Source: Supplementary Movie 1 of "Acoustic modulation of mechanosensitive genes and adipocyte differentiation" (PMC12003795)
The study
The authors use a vibrational transducer with a plastic diaphragm touching the culture medium to send audible-range sound directly to cultured mammalian cells, and ask whether and how cells respond to it.

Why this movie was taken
It is the sound-treated recording in a live-imaging comparison; a separate movie shows cells in silence. Mouse C2C12 myoblasts express EGFP-Lifeact, which labels filamentous actin (shown in greyscale, brighter where there is more signal). A 440 Hz sine-wave sound is emitted at 100 Pa. The transducer was mounted on a heated confocal microscope stage; because vibration disturbs the image, three line scans and four z-stack projections were averaged. Single panel, 204 by 204 pixels, one image per minute for 60 min (61 frames). No clock or scale bar is visible in the frames supplied. One cell fills most of the field; part of another bright object is at the upper left corner in the first frame.

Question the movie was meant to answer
What, if anything, happens to the shape, edge and area of the cell during an hour of sound?

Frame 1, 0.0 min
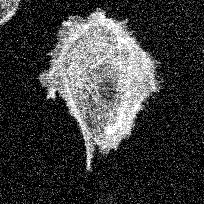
The system is a single C2C12 myoblast, a crawling muscle precursor whose outline is set by a contest within its actin cytoskeleton. In adherent cells generally, branched actin polymerising at the margin pushes out lamellipodia, bundled filaments form spikes, and integrin adhesions anchor these to the substrate, while myosin II contracts cables that pull the edge back. Spread area reflects the balance. Lifeact reports where filaments are dense, but not adhesions or myosin. The experiment asks whether 440 Hz pressure oscillation, far faster than actin turnover, shifts that balance, perhaps through force-sensitive adhesions.

At the start the cell is well spread and asymmetric. Its broad end carries an irregular, ruffled fringe with short spikes, consistent with active or recently active protrusion. Toward the tapered end, one flank is a smooth, inward-curving actin bundle, the shape expected of a contractile cable strung between adhesions, and it continues into a thin process that is probably a tail or retraction fibre. Actin is densest along the opposite flank and in a patch near the tapered end; the dim centre probably marks the nucleus. This suggests a front and rear, but one frame cannot show which edges are moving, and any response to sound must be judged against the silent control.

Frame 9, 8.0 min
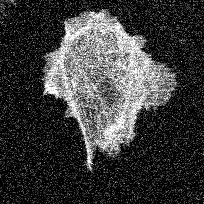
The myoblast is protruding in local bursts, and the strongest has pushed out a new lamellipodium on the flank opposite the concave cable. That margin only flickered with short spikes for the first four minutes. A small lobe appeared at about 5 min and grew by 7-8 min into a broad fan, dimmer in Lifeact than the cell body, as expected of a thin sheet. Its smooth, wide advance suggests Arp2/3-branched actin, probably switched on locally by Rac, though Lifeact cannot show either.

Elsewhere gains and losses alternate. The broad end drew in on one side, then put out a fresh fringe beyond a curved actin band, probably an arc at the lamellipodium's base. The cable and tail barely moved, so their adhesions seem to be holding. The earlier front-rear reading was too simple: the cell is exploring several directions. Untreated myoblasts also do this, so sound cannot yet be credited. The neighbour's edge has largely withdrawn from view.

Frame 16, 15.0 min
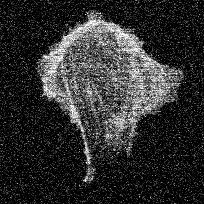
The myoblast is consolidating scattered bursts of protrusion into a broader spread shape. The flank lamellipodium narrowed around 10 min, then widened and pushed further out; its borders now run as straighter, inward-curving edges into the cell body. This suggests that new adhesions are holding the sheet and tension is drawing the margin taut between them. The opposite flank also advanced, filling notches between its lobes, while the ruffled broad end settled into a smoother actin-rich band with one small new protrusion. Together these gains leave the cell about 15% larger in area than at the start.

The concave cable's upper end, which ran into the body from the outset, keeps its place beside faint parallel fibres inside the cell, probably stress fibres. The thin process has lengthened at its tip, which flared from about 12 min, so it is extending rather than being merely a passive retraction fibre, as I suggested. The dense patch near the tapered end dispersed as a spike formed beside it, although generally weaker signal from 14 min makes late intensity comparisons uncertain. Sound remains unproven as the cause.

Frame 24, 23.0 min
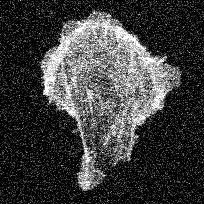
The myoblast is redistributing protrusion around its edge while still spreading. The clearest gain is at the end of the thin process: its flared tip thickened from 16 min, rounded into a paddle by 19-20 min and put out a side lobe by 22-23 min. This resembles a small lamellipodium, so branched actin is probably assembling there while the taut cable behind it stays largely in place.

The flank lamellipodium filled the notch toward the broad end by about 18 min, but its tip and lower corner drew back by 22 min, leaving an actin-dense rim. A thin, Lifeact-poor sheet then pushed beyond that rim by 23 min. This protrusion-retraction-restart sequence suggests that retrograde flow and myosin compact old lamellipodial actin into an arc before a new sheet forms. My earlier idea of adhesions stably holding this sheet was too strong.

New lobes also appeared at the broad end. Each minute the edge gains about 4% of the cell's area and loses about 3%, so most protrusion is cancelled, yet the small excess adds up: the cell grew by roughly 7% over this interval and now covers nearly a quarter more area than at the start. Untreated cells can cycle similarly.

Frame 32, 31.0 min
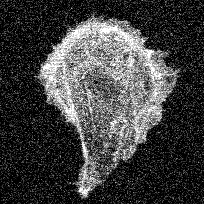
The myoblast is now spreading by filling the concave gaps between its protrusions. On the flank opposite the cable, protrusion shifted from the lamellipodium's tip, which narrowed to a spiky point slightly behind its 23 min position, to the notch below it. The sheet widened downward by 26 min, the notch was largely filled by 28 min, and actin-rich lobes bulged from the new margin by 31 min. Branched actin assembly has probably moved sideways along the edge.

At the tapered end, a thin, Lifeact-poor web had joined the former paddle to the cell body by about 25 min, turning the separate process into a pointed corner whose tip still crept outward. The cable persists on the other side, so adhesions at this corner probably still bear tension. The broad end smoothed into a thick actin arc with a short, spiky fringe, its top drawing in slightly.

Area rose by about another 6%, to roughly 30% above the start. The gain is no faster than in the previous interval; what changed is where it happens, in the gaps rather than at the tips. Without the silent control sound remains unproven as the cause.

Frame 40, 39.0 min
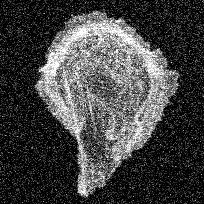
The myoblast has shifted from isolated lobes toward a nearly continuous protrusive rim. Around the broad end, the short spiky fringe grew unevenly into a wider, Lifeact-poor sheet, clearest by 38-39 min, while the actin-dense arc stayed behind it. Branched actin is probably assembling at the margin and being compacted by retrograde flow and myosin at the sheet's base.

On the flank opposite the cable, the lobes merged into a smoother edge by 38-39 min; its tip thinned to spikes around 34-35 min, then refilled as a blunt lobe. The cable side also advanced. The cable's upper part stayed where it was and so came to lie further inside the cell, as a probable stress fibre, whereas its lower part still forms the edge and was carried outward with it, making the inward curve shallower. That edge is no longer simply held back by tension.

The tapered corner widened while its tip stayed in place, suggesting persistent adhesion. Spread area rose by about 8%, the fastest gain so far, to about 40% above the start, but the silent control is still needed.

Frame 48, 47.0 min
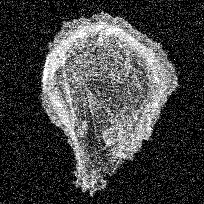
The myoblast now seems to be remodelling its rim more than enlarging, with gains and losses close to balanced: its area dipped by about 3% to 41 min, recovered, and ended only slightly above its 39 min value. Around the broad end, the thin sheet drew in only a little and smoothed by 43 min, keeping one spike, then put out lobes again by 45-46 min. On the flank opposite the cable, the blunt lobe shrank to a spike at 40 min and withdrew by 41 min, then re-expanded from 44 min as a broader sheet that filled the notch beside it. This repeats the earlier protrusion-retraction-restart cycle, probably through actomyosin contraction followed by renewed branched assembly.

On the cable side, the lower margin kept advancing past straight bundles already inside the cell, probably stress fibres still carrying tension. Higher up, the pointed corner shortened into a smooth, Lifeact-dense edge between 46 and 47 min, consistent with local contraction or adhesion release.

Above the tapered neck, a broad actin-dense patch with a sharp inner border took shape from about 40 min, beside a Lifeact-poor strip. It may be a thickened or folded part of the lamella; a projection cannot tell. The tapered tip broadened into a spiky fringe but held its position, supporting continued anchorage. Spreading may be nearing a plateau; sound's role still depends on the silent control.

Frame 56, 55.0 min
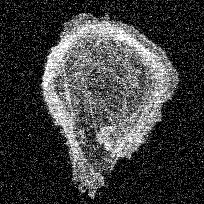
The myoblast is holding its spread size while its rim keeps cycling, which supports the plateau suggested earlier. On the upper cable side, the smooth, Lifeact-dense edge was only a pause: a thin sheet pushed beyond the dense band by 51-52 min, then drew back by 55 min, leaving a thick, dense margin again. The opposite tip sharpened to a point at 51 min, became a square lobe by 54 min, then rounded off. At the broad end, the fringe shrank over the top but persisted as one lobe. Branched assembly and actomyosin retraction are probably still alternating locally within minutes.

The tapered neck gained a little width on the cable side, straightening its former inward curve, while its tip stayed anchored. The internal straight bundles, probable stress fibres, are fainter at 55 min, but they were visible a minute earlier, so noise may explain this. Continued cycling under steady sound shows that motility is not arrested; whether sound promoted the earlier spreading still requires the silent control.

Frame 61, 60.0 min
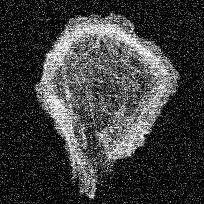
The myoblast ends the hour still cycling its edge at a roughly steady spread size, while its tapered end slims. That tip lost its side lobe by 58 min and narrowed to a blunt process by 60 min, and the web beside it thinned, yet its end stayed in place. Local retraction around a surviving adhesion is the likely reason.

On the cable side, a less dense sheet pushed past the dense band from 57 to 59 min, then the margin drew in above and below a single point by 60 min, as if tension were pulling it taut around one adhesion. At the broad end, protrusion spread across the top and formed a new lobe on the far shoulder. The straight internal bundles were clear again at 56-59 min, so their fading at 55 min was probably noise.

Over the hour the cell became broader and filled most of its concave gaps, mainly before about 40 min. This fits sound-promoted spreading, but one cell without its silent control cannot establish it.

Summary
The myoblast's outline reflects competition between actin-driven protrusion, adhesion and actomyosin contraction. Lifeact shows only the filaments, so Arp2/3, myosin and adhesion roles are inferred. At 0 min the cell was asymmetric, with a ruffled broad end, a concave cable along one flank and a thin process. From about 5 min the opposite flank pushed out a lamellipodium, which became large by 15 min, then partly retracted and restarted. From 16 to 25 min the process tip thickened into a paddle and joined the body through a thin web. Protrusion then filled the notches along the flank (26-31 min) and spread around much of the rim (38-39 min), while the margin advanced beyond the cable's upper part. After about 40 min gains and losses nearly balanced, as lobes withdrew and regrew within minutes, and a sharply bordered dense actin patch formed above the tapered neck. By 60 min a dense actin band ringed most of a broader body, while the tapered tip had slimmed but stayed in place.

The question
The movie partly answers it. Under sound, this cell changed shape, kept its edge active and enlarged its projected area: about 15% by 15 min, 23% by 23 min, 30% by 31 min, 41% by 39 min and 44% by 47 min, with the same value at 60 min. The outcome does not depend on where the faint margin is drawn. Almost all of the change was outward: new ground worth nearly half the starting area was covered and under 2% was given up. Comparing 0, 31 and 47 min shows this best: concave gaps fill and the body widens. In the paper's silent movie, one myoblast also protruded and retracted continually, with at least as much edge turnover for its area, but gains and losses matched; its area wandered within about 10% and ended where it began. In the sound-treated cell gains exceeded losses by about a third over the first 40 min, then nearly matched. The difference is therefore in the balance of protrusion and retraction, not in whether the edge moves. This fits sound-promoted spreading but does not prove it: there is one cell per condition, the silent cell began more elongated, and there is no pre-sound baseline.

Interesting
1. The cable split its behaviour along its length. Its upper part stayed in place as the margin advanced past it, most clearly after about 15 min, so what was edge cable there became an internal bundle; its very top was already internal at 0 min. Its lower part remained at the edge and was carried outward. A second straight bundle nearer the nucleus was inside the cell throughout and did not come from the edge. Confidence in these positions is good; that they are stress fibres is inferred. Imaging Lifeact with myosin light chain and paxillin, then cutting the bundle by laser, would test its anchorage and tension.

2. The thin process acquired a flared tip, then a paddle and web (12-31 min), so an apparent tail can become a protrusive site. I am confident of the shape change, less so of local branched assembly. Imaging Arp2/3 or a Rac sensor, with CK-666 inhibition, would test it.

3. The early ruffled fringe gave way to a broad peripheral actin band with sheets cycling beyond it. The band was about 1.3 times as bright as the cell centre for much of the first 40 min and 1.8 times at 60 min, mostly because the centre dimmed. In other mesenchymal cells transverse arcs assemble from short bundles made in the lamellipodium (PMC3718327), which may be happening here as the cell becomes less polarised. Confidence is moderate for the redistribution, since focus drift or thinning could dim the centre, and low for its cause. Edge-velocity kymographs in many sound-treated and silent cells, with and without myosin or FAK inhibition, would test this.

